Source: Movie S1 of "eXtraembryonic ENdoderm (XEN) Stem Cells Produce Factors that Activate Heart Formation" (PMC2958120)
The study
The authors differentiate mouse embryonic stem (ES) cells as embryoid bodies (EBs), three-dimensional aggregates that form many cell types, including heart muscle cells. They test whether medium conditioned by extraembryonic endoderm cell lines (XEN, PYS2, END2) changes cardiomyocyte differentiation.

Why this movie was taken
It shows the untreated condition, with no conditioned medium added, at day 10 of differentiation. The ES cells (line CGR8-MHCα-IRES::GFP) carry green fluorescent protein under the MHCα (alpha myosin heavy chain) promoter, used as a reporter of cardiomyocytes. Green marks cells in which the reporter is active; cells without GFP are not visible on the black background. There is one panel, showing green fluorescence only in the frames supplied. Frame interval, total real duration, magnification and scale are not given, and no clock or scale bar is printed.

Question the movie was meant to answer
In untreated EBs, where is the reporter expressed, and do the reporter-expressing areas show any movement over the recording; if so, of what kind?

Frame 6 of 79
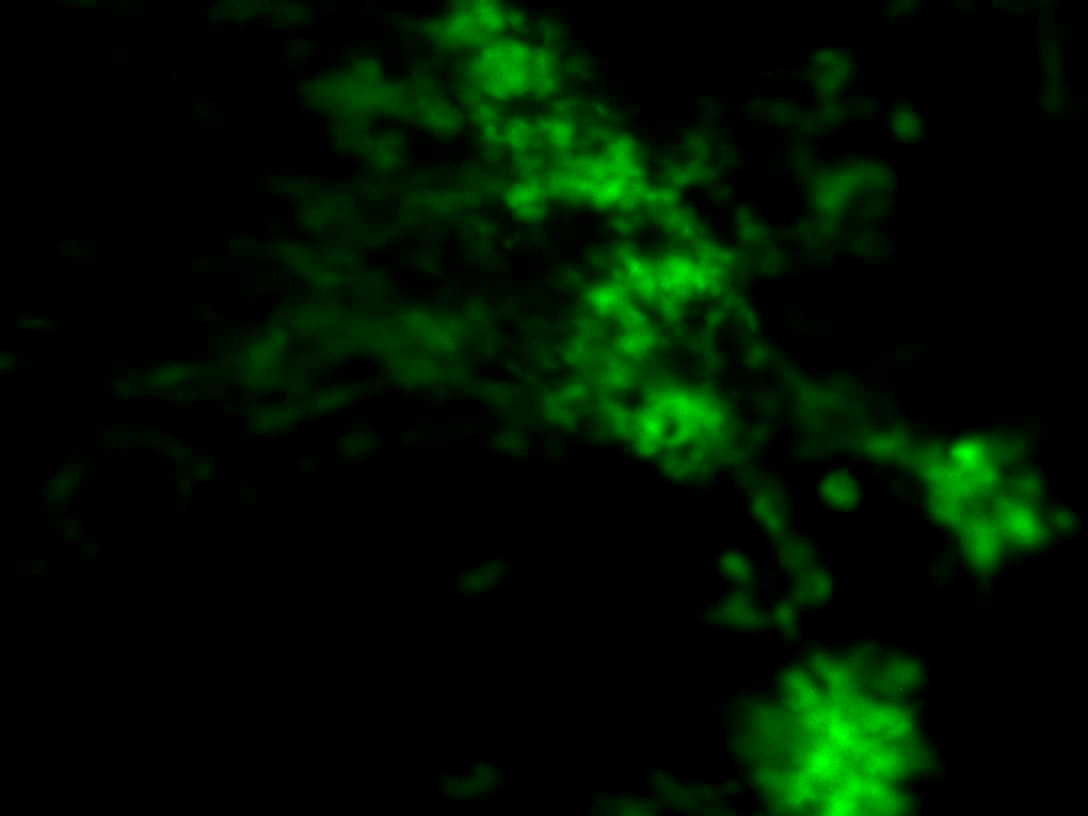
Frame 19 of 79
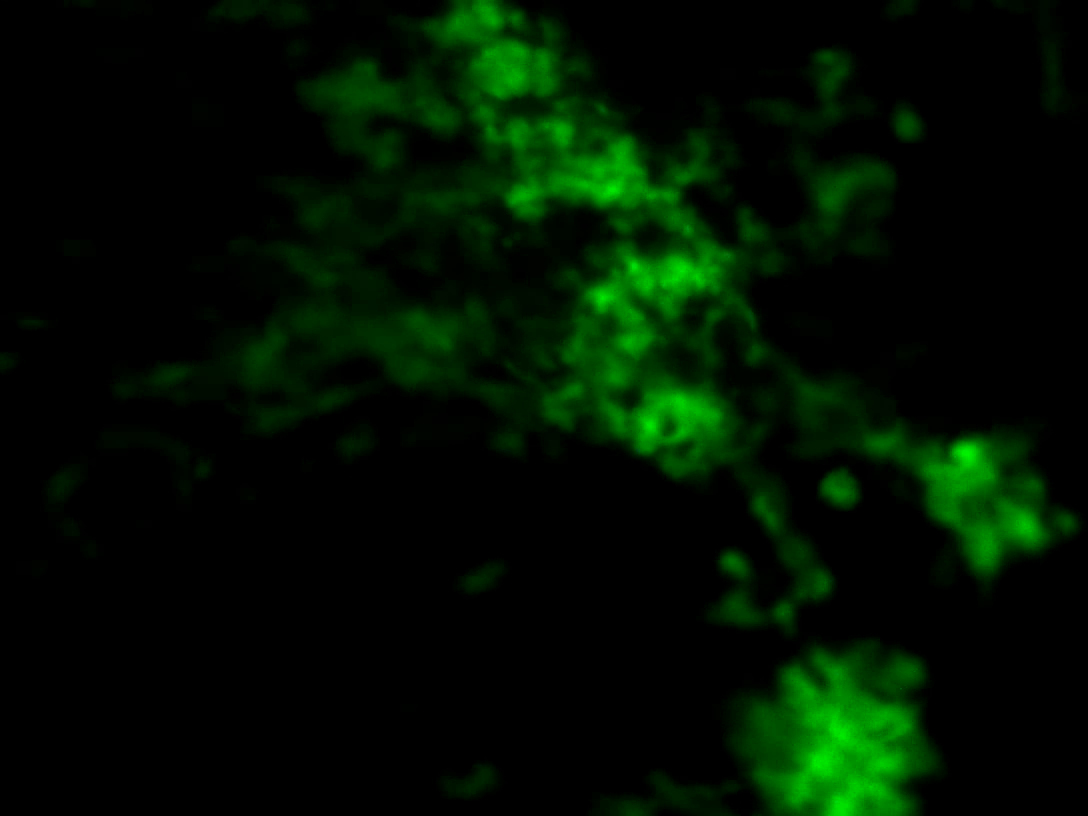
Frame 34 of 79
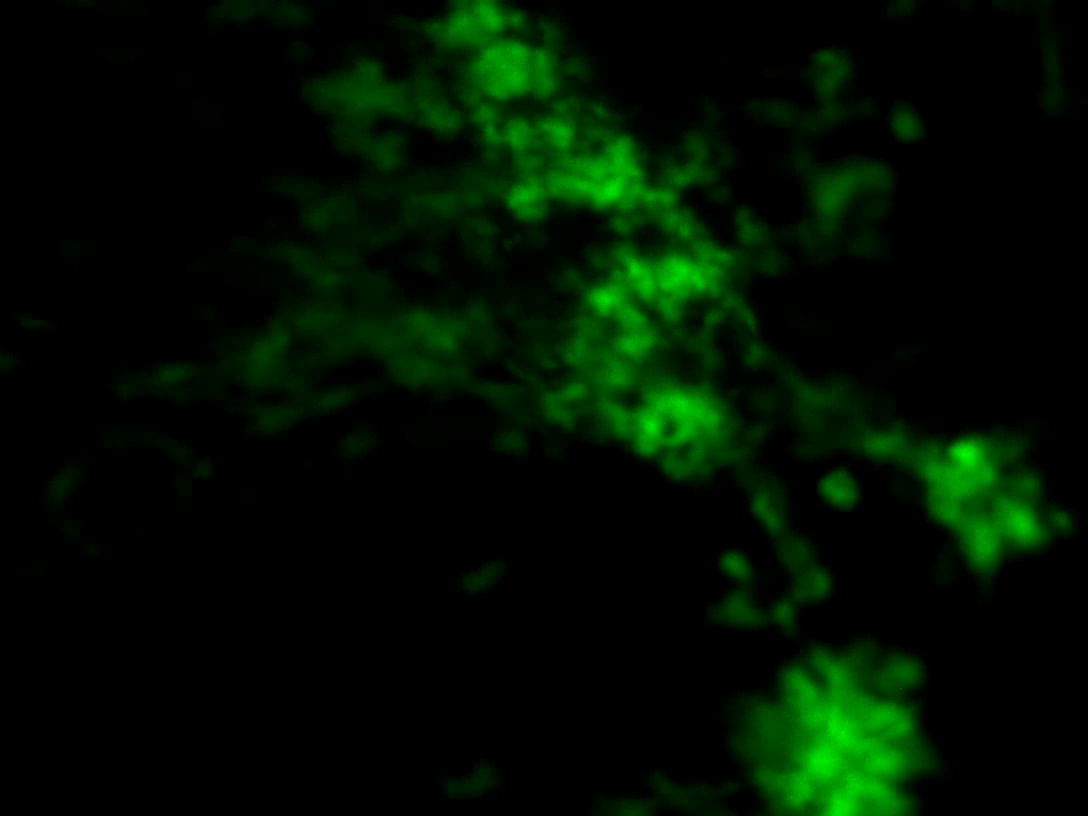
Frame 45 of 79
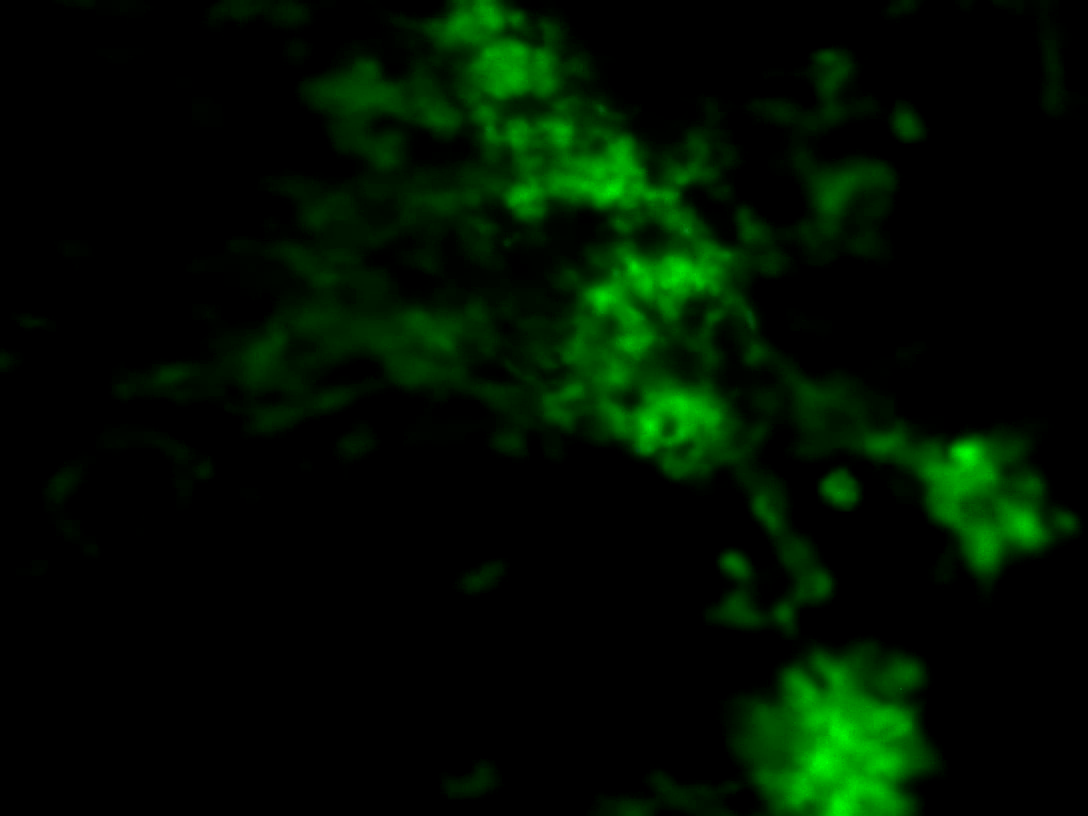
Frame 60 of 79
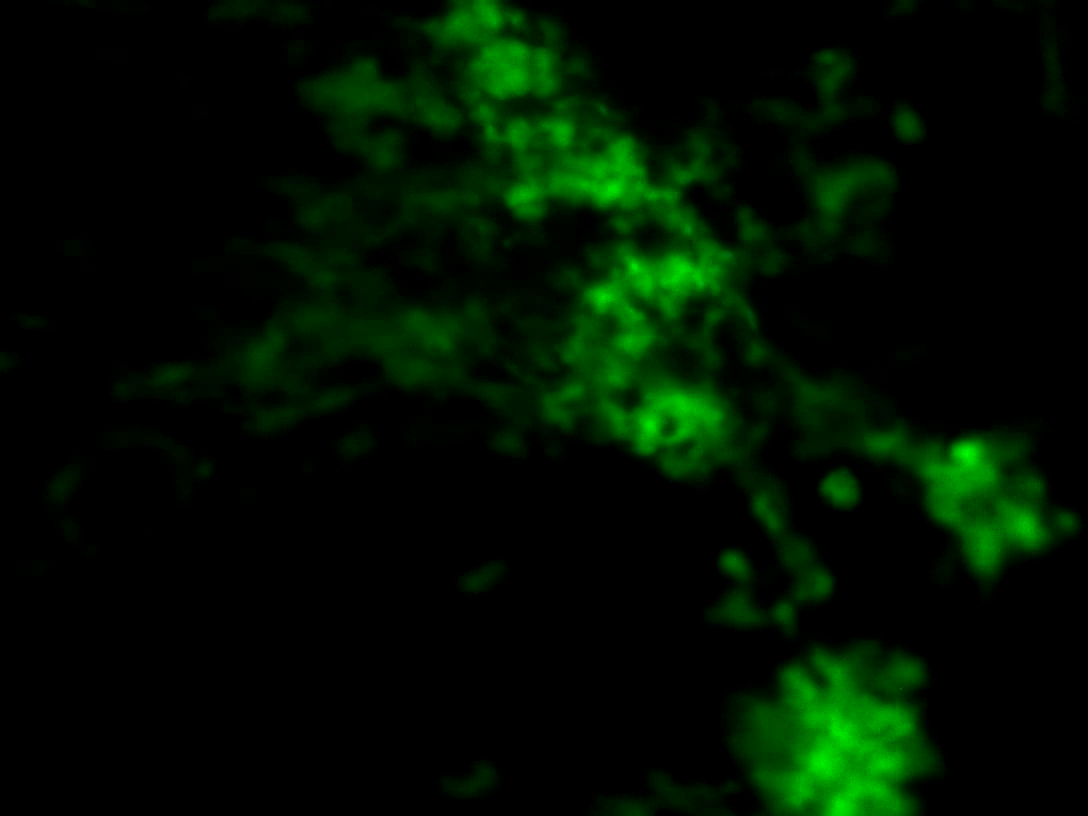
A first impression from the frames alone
The beat interval steps from four to five frames within about one cycle instead of drifting. The kymograph shows contractions four frames apart up to frame 34 (22, 26, 30, 34), then five frames apart to the end (39, 44, 49 and so on). A 25% lengthening at one point, with nearly constant spacing on each side, looks more like a switch than the gradual slowing expected from cooling or light damage. Inference: a different pacemaking focus could have taken over, or a fast focus could have begun to be blocked on its way out. A change in camera timing at that point would produce the same step, and no clock is printed. Sampling at four to five frames per beat makes the apparent step coarser than the real change may be.

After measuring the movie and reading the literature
Beating heart tissue abruptly slows within one beat
In one untreated mouse embryoid body, the interval between beats jumps from about 4.1 to about 5.1 movie frames in a single beat, and one of five measured regions shifts its timing very slightly at the same beat, but lost video frames could mimic the interval jump and the cause is untested.

The tissue beats as one unit and its rhythm steps, once, in one movie. The test that would settle the cause, reading the original frame times, cannot be run on the decoded file.

Fitting one contraction waveform to 18 beats gives 17 intervals with about 0.02 frame of fit noise. All 8 before the step lie between 4.0 and 4.25 frames; 8 of 9 after it lie between 4.99 and 5.27. The change takes one beat, after the contraction near frame 34.6, in 5 of 5 regions. One later interval, 4.37 frames, contradicts the first reader's 'five frames to the end'. The same fit recovers simulated gradual slowing as gradual, so coarse sampling did not create the step.

Only the rest between contractions lengthened. Contraction width is unchanged, which rules out a uniform change of camera interval.

Frame loss is the serious rival. The step is 1.01 frames, and adding one frame to each of the 9 short intervals makes the whole series nearly uniform. Motion in diastole is too slight to show a missing frame.

One observation speaks against loss alone. The bridged right cluster shifts relative to the bottom cluster, from slightly late in 9 of 9 early beats to earlier or near zero in the 8 late beats other than the short one. The best break falls on the step beat in 6 of 6 analysis variants (p 0.005 or less). Deleting one diastolic frame from each of eight late beats moved these timings by at most 0.015 frame, so loss alone does not make the shift. In 6 of 6 phase-matched pairs the right cluster differs more across the step than within either block. But the shift is below 0.1 frame and is clear in only 1 of 4 regions compared with the bottom cluster; the diagonal is borderline, and centre and top show none. Raw differences do not separate it clearly. Its apparent reversal on the short interval depended on the analysis and is withdrawn.

I favour a real abrupt slowing at 60-65%, frame loss at about 30%. A new leading focus, a rate change in one pacemaker, and altered conduction remain untested; uniform intervals make partial block unlikely (inference).

Movie S2 shows no step in three intervals, a weak control. The source text and Figs 1, 2, 3, 5, 6 and 12 report no intervals. Abrupt changes of leading site are known in cultured cardiomyocytes (PMC9541716; PMC4452796). What is left is one possible instance in a mouse embryoid body.

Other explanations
1. Frames lost in capture or export, about one per beat to frame 33 and one more between 55 and 59 (about 30%). FOR: step 1.01 frame; adding one frame to the 9 short intervals gives a nearly uniform series (5.03-5.38 for all 17); regular 5-to-4 decimation of a 5.11-frame beat predicts 4.09, observed 4.10; the same loss injected into the late beats produces 3.99-4.26 intervals; the short late beat is late-type in one analysis, as a lost frame would predict. AGAINST: cannot shift one cluster relative to another (injection test); a coincident real change would be needed. Early single-frame diastolic steps are not enlarged, a weak test.
2. Uniform change of camera interval (about 3%): predicts rescaled contractions; best stretch 1.016.
3. Smooth slowing from cooling or light (about 2%): simulated ramps are recovered as ramps. Heat or light as trigger of an abrupt change is not excluded.
4. Within a real change: pacemaker shift versus one pacemaker with interval-dependent conduction or mechanics. Not separable; timing correlates with preceding interval (Spearman -0.64, p=0.005, n=17) but mostly because there are two blocks, and the only informative beat (59.3) depends on the analysis.
5. Partial exit block: intervals are uniform within each block, with no grouped beats or doubling. Unlikely.

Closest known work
Nearest: PMC9541716 (opened by passages). Murine ventricular cultures on electrode arrays; origin of activation 'prone to abrupt and unpredictable changes', with irregular intervals. Same: abrupt changes of pattern with variable intervals. Differs: 2D, electrically mapped, 15-min recordings, no single sustained step in an EB. What is left as new: one instance of a sustained one-beat step in a mouse EB, if the frame timing is sound.
PMC4452796 (opened by passages): neonatal rat monolayers; on average 1.3-2.8 activation sites within 30 s. Differs: species, 2D, calcium mapping.
PMC8178324 (opened by passages): two joined clusters synchronise to an interval longer than either alone. Differs: slowing follows physical joining.
PMC5744947 (opened by passages): wild-type EB foci about 50 bpm on days 11-12; no step in the passages read.
PMC7770336, PMC8069964 (search result only): leading-pacemaker shifts in the sinoatrial node.
Eight searches gave no stepwise interval change in a mouse EB; they cover titles and abstracts only.

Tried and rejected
Withdrawn after a check: that the right cluster reverts to its early timing on the short interval; the sign depends on how the resting image is subtracted.
Optical flow gave unstable vectors, increasingly after frame 45, and was dropped. Whole-image PCA mixed motion with bleaching and compression resets, so rest-frame subtraction was used. Late-diastolic relaxation steps were too small to reveal missing frames. The timing map has mixed signs and no clear wave direction. Top region first appeared 0.15 frame later after the step; no significant break on retest. Raw frame differences do not separate the step clearly: early-early 2.75 and 3.37, across the step 3.41 and 3.34, late-late 2.60 and 2.35.

